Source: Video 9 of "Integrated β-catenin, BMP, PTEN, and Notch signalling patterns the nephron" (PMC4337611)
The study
The authors culture embryonic mouse kidneys, dissected at E12.5, and use reporters and small-molecule inhibitors to study signalling in developing nephrons, which form next to the branching ureteric bud.

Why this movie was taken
It compares a signalling reporter under inhibitors of different pathways, alone and combined. All kidneys carry TCF/Lef::H2B-GFP, a nuclear GFP reporting β-catenin signalling activity (shown in grey; brighter means more reporter). LDN193189 blocks BMP receptors, Ly294002 blocks PI3K, and CHIR inhibits GSK-3β and is used to activate β-catenin signalling. Six panels. Top row, left to right: control (CTRL), 4 µM LDN193189, 20 µM Ly294002. Bottom row: 1.5 µM CHIR, 1.5 µM CHIR + 4 µM LDN193189, 1.5 µM CHIR + 20 µM Ly294002. Live wide-field imaging; the printed clock runs from 0 to 2820 min over 48 frames (about 60 min apart). Scale bars 100 µm. Yellow outlines mark regions of interest; the caption does not explain them. Display brightness was adjusted for presentation, so some pixels look saturated.

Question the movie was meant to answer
Does reporter signal, in level, location or timing, differ between these treatments as the kidneys develop?

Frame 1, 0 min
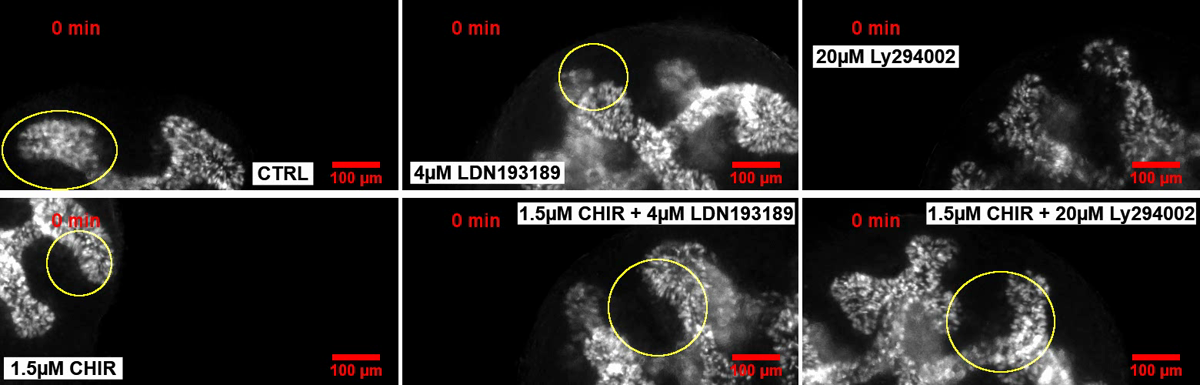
The embryonic kidney grows by exchange between two tissues: the ureteric bud, an epithelial tree that will become the collecting ducts, and the mesenchyme around its tips, which holds the nephron progenitors. In other work, Wnt9b from the bud prompts progenitors to aggregate and become epithelial vesicles, usually beneath the tips, and β-catenin activity must then be tuned in level and place as each nephron elongates and is patterned. CHIR stabilises β-catenin by inhibiting GSK-3β, so the panels ask whether blocking BMP receptors or PI3K alters β-catenin output, alone or on top of that push.

At the start, the ureteric bud carries nearly all the reporter signal in every panel: individual nuclei stand out along its forked branches and swollen tips, while the adjacent mesenchyme is dark or only hazy. Some haze is probably out-of-focus bud in this wide-field view. No distinct reporter-positive nephron is evident, and several outlines enclose dark mesenchyme beside a tip, where nephrons would be expected to form. Since treatment has presumably just begun, brightness differences between panels probably reflect the individual kidney, focus and display adjustment. H2B-GFP is also long-lived, so newly activated cells should be easier to detect than a shutdown of signalling, which would show up late.

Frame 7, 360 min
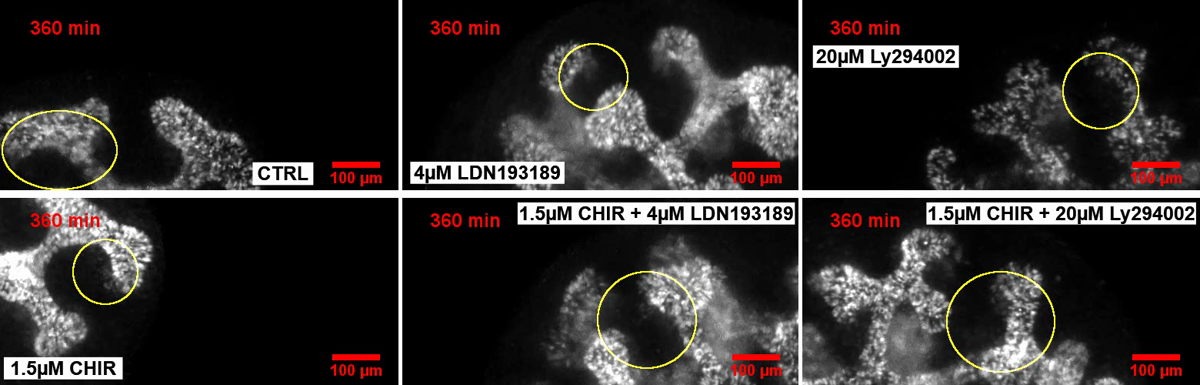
The ureteric bud is still branching in all six kidneys, while the mesenchyme has not clearly switched on the reporter. In LDN193189 the outlined tip has split into two lobes with a dark cleft between them. In control and CHIR the tips have broadened and curve around dark mesenchyme, and with Ly294002 the lobes are also enlarging. GDNF–RET signalling partly through PI3K drives tip growth in other work, yet the same inhibitor left branching unaffected at 24 h and disturbed it by 48 h in similar cultures (PMC4400645), so early growth with Ly294002 is expected and does not show that the drug has failed.

Six hours of CHIR, alone or combined, has not lit up the mesenchyme broadly. Reporter transcription and GFP maturation cause a lag, but progenitors may also respond only once they begin forming a nephron. A few dim nuclei may be appearing inside the bend of the CHIR tip, though out-of-focus bud could explain them. The Ly294002 outline, new at 240 min, likewise encloses mostly dark mesenchyme beside a tip.

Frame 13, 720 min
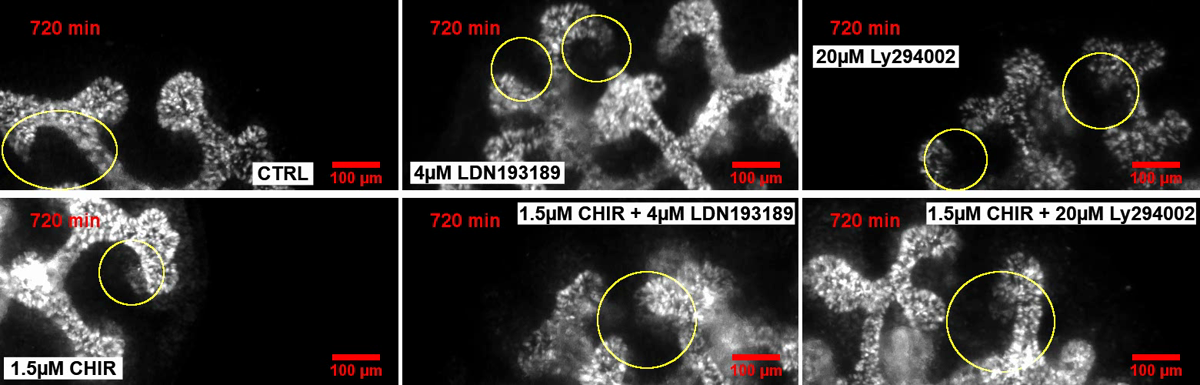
GSK-3β inhibition is now switching on the reporter in the mesenchyme capping the bud tips, where nephron progenitors sit. With CHIR, faint speckled nuclei form a halo around the tip and along the kidney edge, distinct by 600–720 min; nuclei-like spots near the bud are about three times as dense as at 0 min. With CHIR + Ly294002 similar speckles surround the branches, and with CHIR + LDN193189 they are only beginning. Control, LDN193189 and Ly294002 show no such rise. Because these spots resolve as nuclei and increase only with CHIR, out-of-focus bud is an unlikely source, although all are far dimmer than the bud. The cap therefore answers the drug broadly but weakly.

The first brighter cells outside the bud are probably also appearing where early nephrons should form. With CHIR, the dim nuclei in the crook of the tip, doubtful at 360 min, persist as a small patch. With CHIR + Ly294002, a similar faint patch emerges beside the outlined branch. Dim signal also lies under the outlined tips with LDN193189 and Ly294002, so CHIR is not clearly required there. If these are nascent nephrons, output rises most where aggregating progenitors also receive Wnt9b from the bud.

Branching continues: the CHIR tip is notching into two lobes, and the control tips round up and extend around mesenchyme that is still dark. Neither PI3K nor BMP receptor inhibition has visibly stopped bud growth.

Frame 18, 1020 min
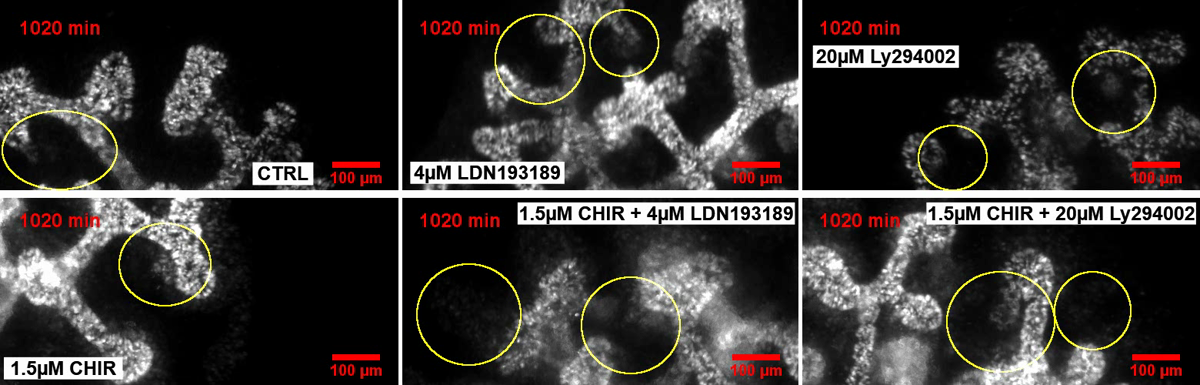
Some progenitors now appear to be organising into early nephrons, and their β-catenin output rises as they do. With CHIR, the doubtful patch in the crook of the tip becomes a compact, rounded cluster of reporter-positive nuclei by about 900 min. With CHIR + Ly294002, a similar cluster, roughly 50 µm across, sits against the branch, darker in its middle. That size, shape and position fit a pretubular aggregate or renal vesicle. These cells remain dimmer than the bud.

The CHIR-treated cap cells are meanwhile spreading away from the bud. The halo seen at 720 min now stretches into a thin strand of faint nuclei along the kidney edge, separated by dark tissue from the region between the two tips. Progenitors in CHIR are known to become motile and leave the tips (PMC4400645), although unequal tissue growth could also carry them. With CHIR + LDN193189, a broad field of very faint nuclei becomes distinct beside the bud by about 840 min, and with CHIR + Ly294002 faint nuclei are scattered around the branches.

Ly294002 alone shows a faint rounded patch between the lobes, and LDN193189 a dim one beneath a tip. Neither drug therefore seems to prevent nephron onset, assuming these are nephrons. The control outline stays largely dark, perhaps because its nephron is later or weaker. Bud tips continue to elongate and reshape.

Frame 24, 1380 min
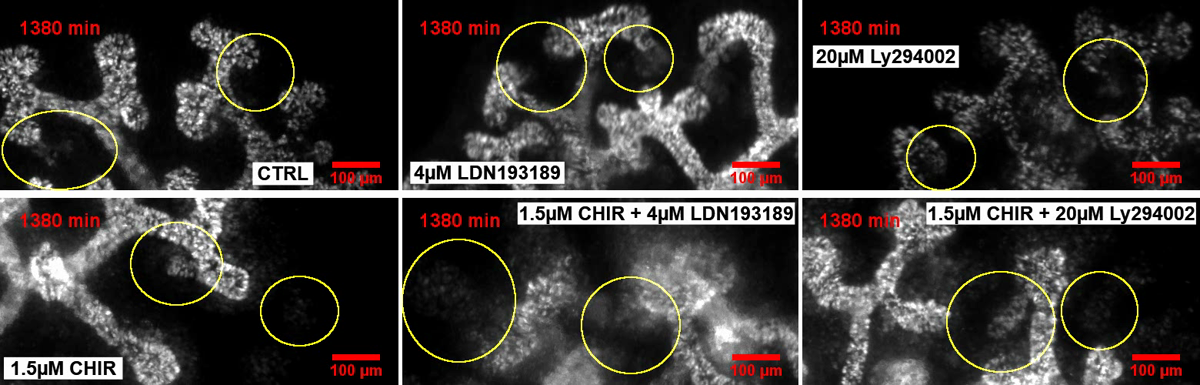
The early nephrons are growing as distinct structures while their β-catenin output rises. With CHIR, the reporter-positive cluster stands out more brightly in the crook as the adjacent bud tip extends past it, which supports a separate nephron rather than out-of-focus bud. With CHIR + Ly294002, the cluster beside the branch enlarges and lengthens, consistent with a vesicle beginning to elongate.

The control now has a faint patch of nuclei within its first outline, barely discernible at about 1140 min and clear by 1260 min, so its earlier darkness probably reflected a later or weaker start. LDN193189 and Ly294002 alone each retain dim patches near tips, again suggesting that neither blocks onset.

The responding cap cells now behave differently between treatments. With CHIR, the strand along the kidney edge breaks into separate loose groups between about 1200 and 1380 min, leaving dark gaps between them and the bud. With CHIR + LDN193189, the speckles strengthen into a broad, diffuse patch that remains beside the bud. With CHIR + Ly294002, faint nuclei spread around the branches and gather loosely in the distal outline. GSK-3β inhibition thus activates cap cells in all three, and what differs is their brightness and where they settle.

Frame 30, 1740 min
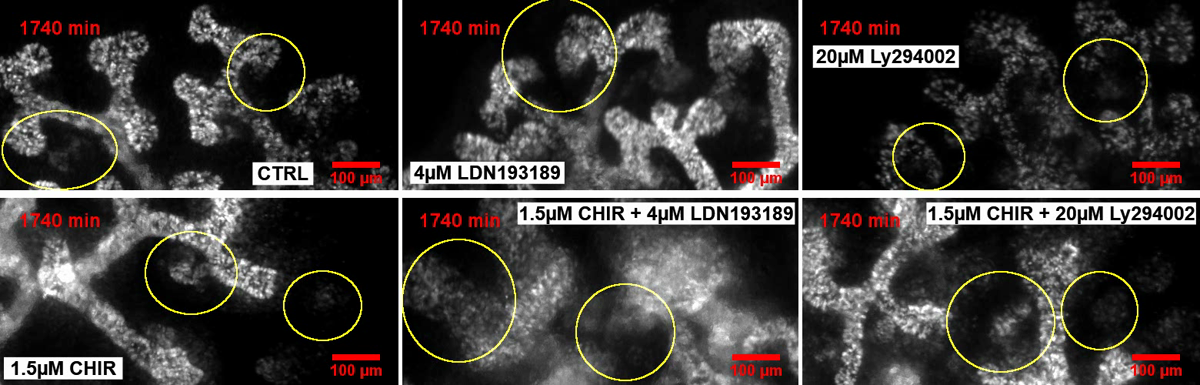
The clearest change is in CHIR + LDN193189, where the diffuse mesenchymal response strengthens into a field of distinct reporter-positive nuclei reaching almost to the neighbouring bud. The field roughly triples in displayed brightness from 1380 min, over a broad area, as if many cells raise β-catenin output together rather than one nephron spreading. Resolved nuclei argue against haze alone, though this kidney is blurred. With LDN193189 alone, comparable mesenchyme stays dark, so BMP receptor blockade seems insufficient without GSK-3β inhibition. BMP–SMAD signalling makes older progenitors responsive to Wnt, but E12.5 progenitors do not need it, and blocking both BMP receptors and GSK-3β strongly raised their reporter in similar cultures (PMC4400645). Progenitors are therefore the likeliest responders, although no lineage marker is shown here.

With CHIR, the loose groups of cap nuclei near the kidney edge are drawing together and brightening, unlike that broad field. The nephron in the crook also enlarges and brightens, its nuclei now partly ringing a darker centre, as in an epithelial vesicle. The CHIR + Ly294002 nephron brightens too, and its distal cluster becomes rounder. Control and Ly294002 patches remain dim, while LDN193189 bud lobes round up and separate, showing continued branching.

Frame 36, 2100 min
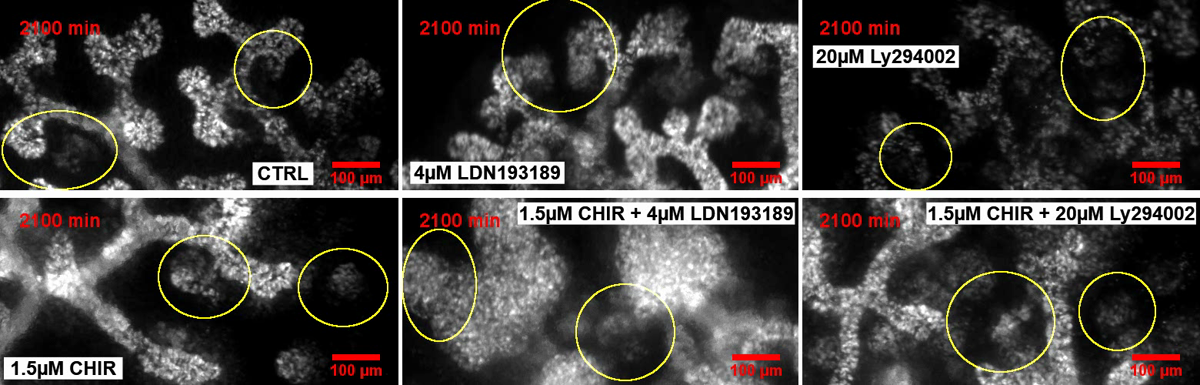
With CHIR + LDN193189, the mesenchymal response becomes nearly continuous. Reporter-positive nuclei fill the dark gap between the outlined field and its neighbouring bud, leaving broad masses, roughly 200 µm across, in which bud and mesenchyme can no longer be told apart. The field has about doubled again in displayed brightness since 1740 min, so rising β-catenin output, with crowding or expansion of responding cells, probably explains the merging; swollen bud tissue could contribute. Neither drug alone produces this. As CHIR alone had already activated the cap weakly, BMP receptor blockade appears to raise the level of that response and keep the cells around the bud.

With CHIR alone, the dispersed cap cells have instead gathered into compact groups. The distal nuclei condense and brighten into a rounded cluster, with another beyond the lower branch, both detached from the bud. Strong Wnt activation makes isolated progenitors aggregate in culture (PMC11463967), so these could be pretubular aggregates, though no epithelial wall is evident. The older nephron in the crook brightens unevenly, possibly an early sign of patterning.

With CHIR + Ly294002, the distal cluster likewise rounds up, the nephron beside the branch keeps a bright, elongated segment, and a broad speckled mass becomes visible between the two branches. Control patches stay dim. Ly294002 alone shows scattered weak nuclei in its outlines, and its bud is about a third dimmer than at the start.

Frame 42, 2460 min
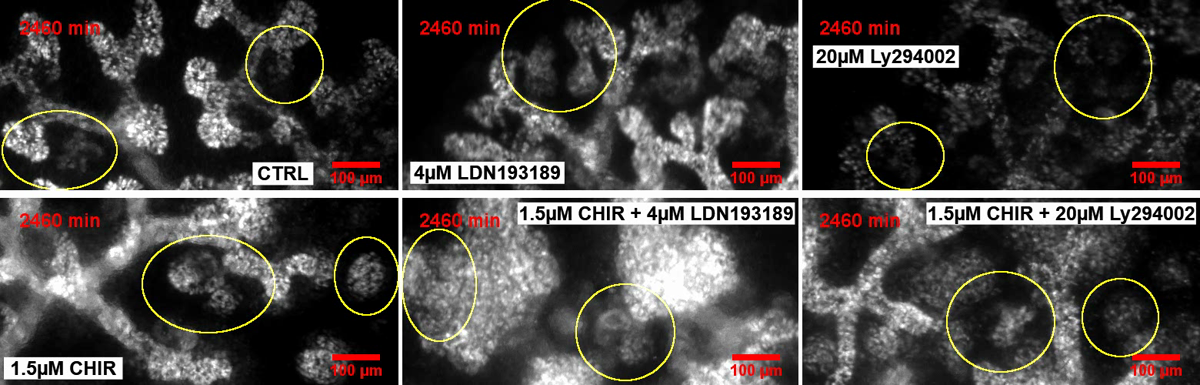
With CHIR, β-catenin output keeps rising inside compact clusters and nephrons, while the tissue between them stays dark. The distal cluster brightens and enlarges to nearly 100 µm as a rounded, sharply bounded group of nuclei, and the one beyond the lower branch does the same. In the crook, a second rounded cluster with a darker centre emerges beside the first and brightens. The two could be segments of one bending nephron, as expected when a vesicle becomes an S-shaped body, or two neighbouring nephrons; one focal plane cannot separate these.

CHIR + Ly294002 now shows a broad response of its own. The speckled mass between the branches fills out to more than 150 µm across and clearly brightens, and reporter-positive nuclei also crowd around the outlined branch's tip until its edge is hard to follow. PI3K inhibition greatly increases the β-catenin response of progenitors to CHIR in similar cultures (PMC4400645), so this is probably cap mesenchyme joining large nephron-forming masses. The bright segment of the older nephron holds steady.

With CHIR + LDN193189, the broad response brightens further, near saturation in the brightest mass, but adds little territory. Next to it, curved, ring-like structures with dark centres become clearer, so some cells may still form epithelium despite BMP receptor blockade.

Control patches remain weak. With Ly294002 alone, bud and nephron-like patches stay dim, consistent with weaker β-catenin output, although focus and display could contribute.

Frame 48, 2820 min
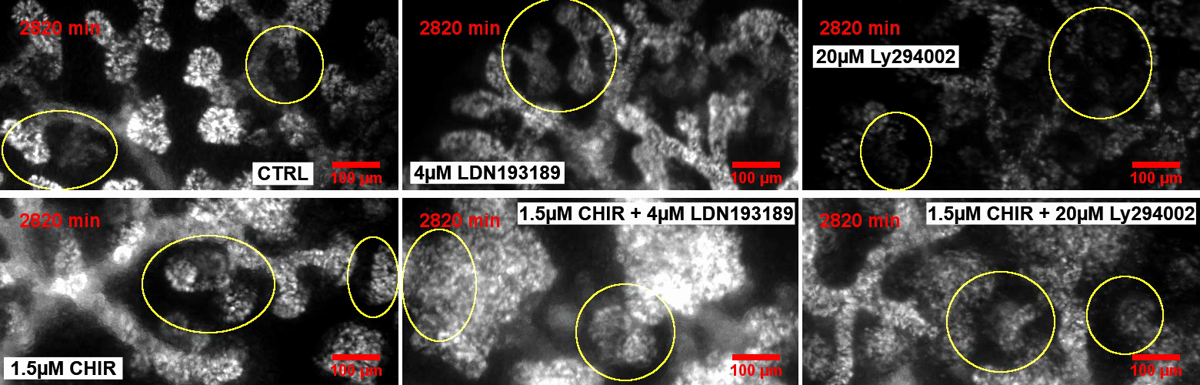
With CHIR, the bud and nephrons keep growing together. The branch beyond the crook forks more clearly, one arm extending toward the distal cluster and the other rounding into a new tip. The distal cluster moves outward as that arm approaches, probably carried by expanding tissue or its own cell movement, and stays compact and reporter-positive. In the crook, the second cluster enlarges and brightens, while much dimmer tissue lies between it and the first. If they belong to one nephron, β-catenin output is unequal along it, as expected during patterning, but two nephrons remain possible.

With CHIR + LDN193189, the broad response persists with little further rise in the outlined field, and the ring-like structures fill into a brighter, lobed group abutting the neighbouring mass. With CHIR + Ly294002, the older nephron's signal has plateaued and its bright segment is less distinct, but the mass between the branches keeps brightening to about double its 2100-min level, so the tissue as a whole has not plateaued.

Two outlined LDN193189 lobes now hang from the bud by thin necks, dimmer than the bud above; they may be bud tips on slender stalks or nephrons joined to it. Control nephrons remain weak beside bright tips. Ly294002 stays dimmest, yet several faint rounded bodies lie between its branches, so nephrons probably continue to form despite low reporter. Over 47 h, CHIR alone leaves compact clusters, whereas adding either BMP receptor or PI3K blockade produces broader masses, strongest and most continuous with LDN193189.

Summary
The ureteric bud branches into mesenchyme, whose progenitors form nephrons beside its tips. At 0 min, β-catenin reporter signal is almost confined to the bud. All six buds then branch. By about 600–840 min, faint reporter-positive nuclei appear in the mesenchyme around the tips in all three CHIR kidneys, but not without CHIR. Brighter patches beside tips become compact clusters by 1020 min with CHIR and CHIR + Ly294002, probably pretubular aggregates or renal vesicles.

The responding mesenchyme then takes different courses. With CHIR, it stretches into a strand along the kidney edge (1020 min), breaks into groups (1380 min) and condenses into detached, bright clusters (2100–2460 min). With CHIR + LDN193189, it stays beside the bud, brightens steadily and merges into broad masses by 2100 min. With CHIR + Ly294002, a large mass between branches brightens later, about doubling from 2100 to 2820 min, while an older nephron plateaus. Control and LDN193189 nephrons stay weak. With Ly294002 alone, bud and nephron patches end dimmest. Stable H2B-GFP reports accumulated output, so plateaus or shutdowns are hard to time.

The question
Yes in location, with limits on level and timing. Mesenchyme around the tips responds only when CHIR is present; LDN193189 or Ly294002 alone leaves it mostly dark. CHIR alone ends with signal in discrete clusters, nephrons and bud, whereas both combinations give broader masses (2100–2820 min), most continuous with LDN193189. Level also appears to differ: CHIR + LDN193189 mesenchyme becomes brightest, nephrons are brighter with CHIR than in control, and the Ly294002 bud loses about 40% of its displayed brightness while the control bud does not dim. Timing is less certain: clusters become recognisable earlier with CHIR or CHIR + Ly294002 than in control (by 1020 versus about 1140–1260 min), but starting stages may differ. One kidney per condition, wide-field blur, adjusted display and near-saturation of the brightest mass prevent firm ranking of levels.

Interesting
1. CHIR alone and CHIR + LDN193189 activate similar mesenchyme, but the cells disperse and re-cluster in one and stay around the bud in the other. Motile progenitors leaving the tips in CHIR but remaining with added LDN193189 were reported in similar cultures (PMC4400645). BMP signalling may therefore influence cell position as well as output, though tissue growth could carry the cells. The different locations are fairly certain, active migration is not. Six2 and Foxd1 lineage labels with single-cell tracking would test this.

2. The bud dims with Ly294002 alone but much less with CHIR + Ly294002, whereas nephron progenitors are reported to raise β-catenin activity when PI3K is blocked (PMC4400645). PI3K may thus act oppositely in the two tissues, perhaps sustaining the bud by restraining GSK-3β, although poor health, focus or loss of a tip state could dim the bud. The dimming recurs in a separate Ly294002 kidney of the same study; its cause is of low confidence. A constitutive nuclear reporter, viability staining and a second PI3K inhibitor would help.

3. Control bud tips stay bright while many stalks look dim or blurred by 2820 min. If tip cells divide faster, diluting H2B-GFP, their brightness implies continued production. Stalks may also lie out of focus, so confidence is moderate. Confocal imaging with a destabilised reporter would distinguish these.

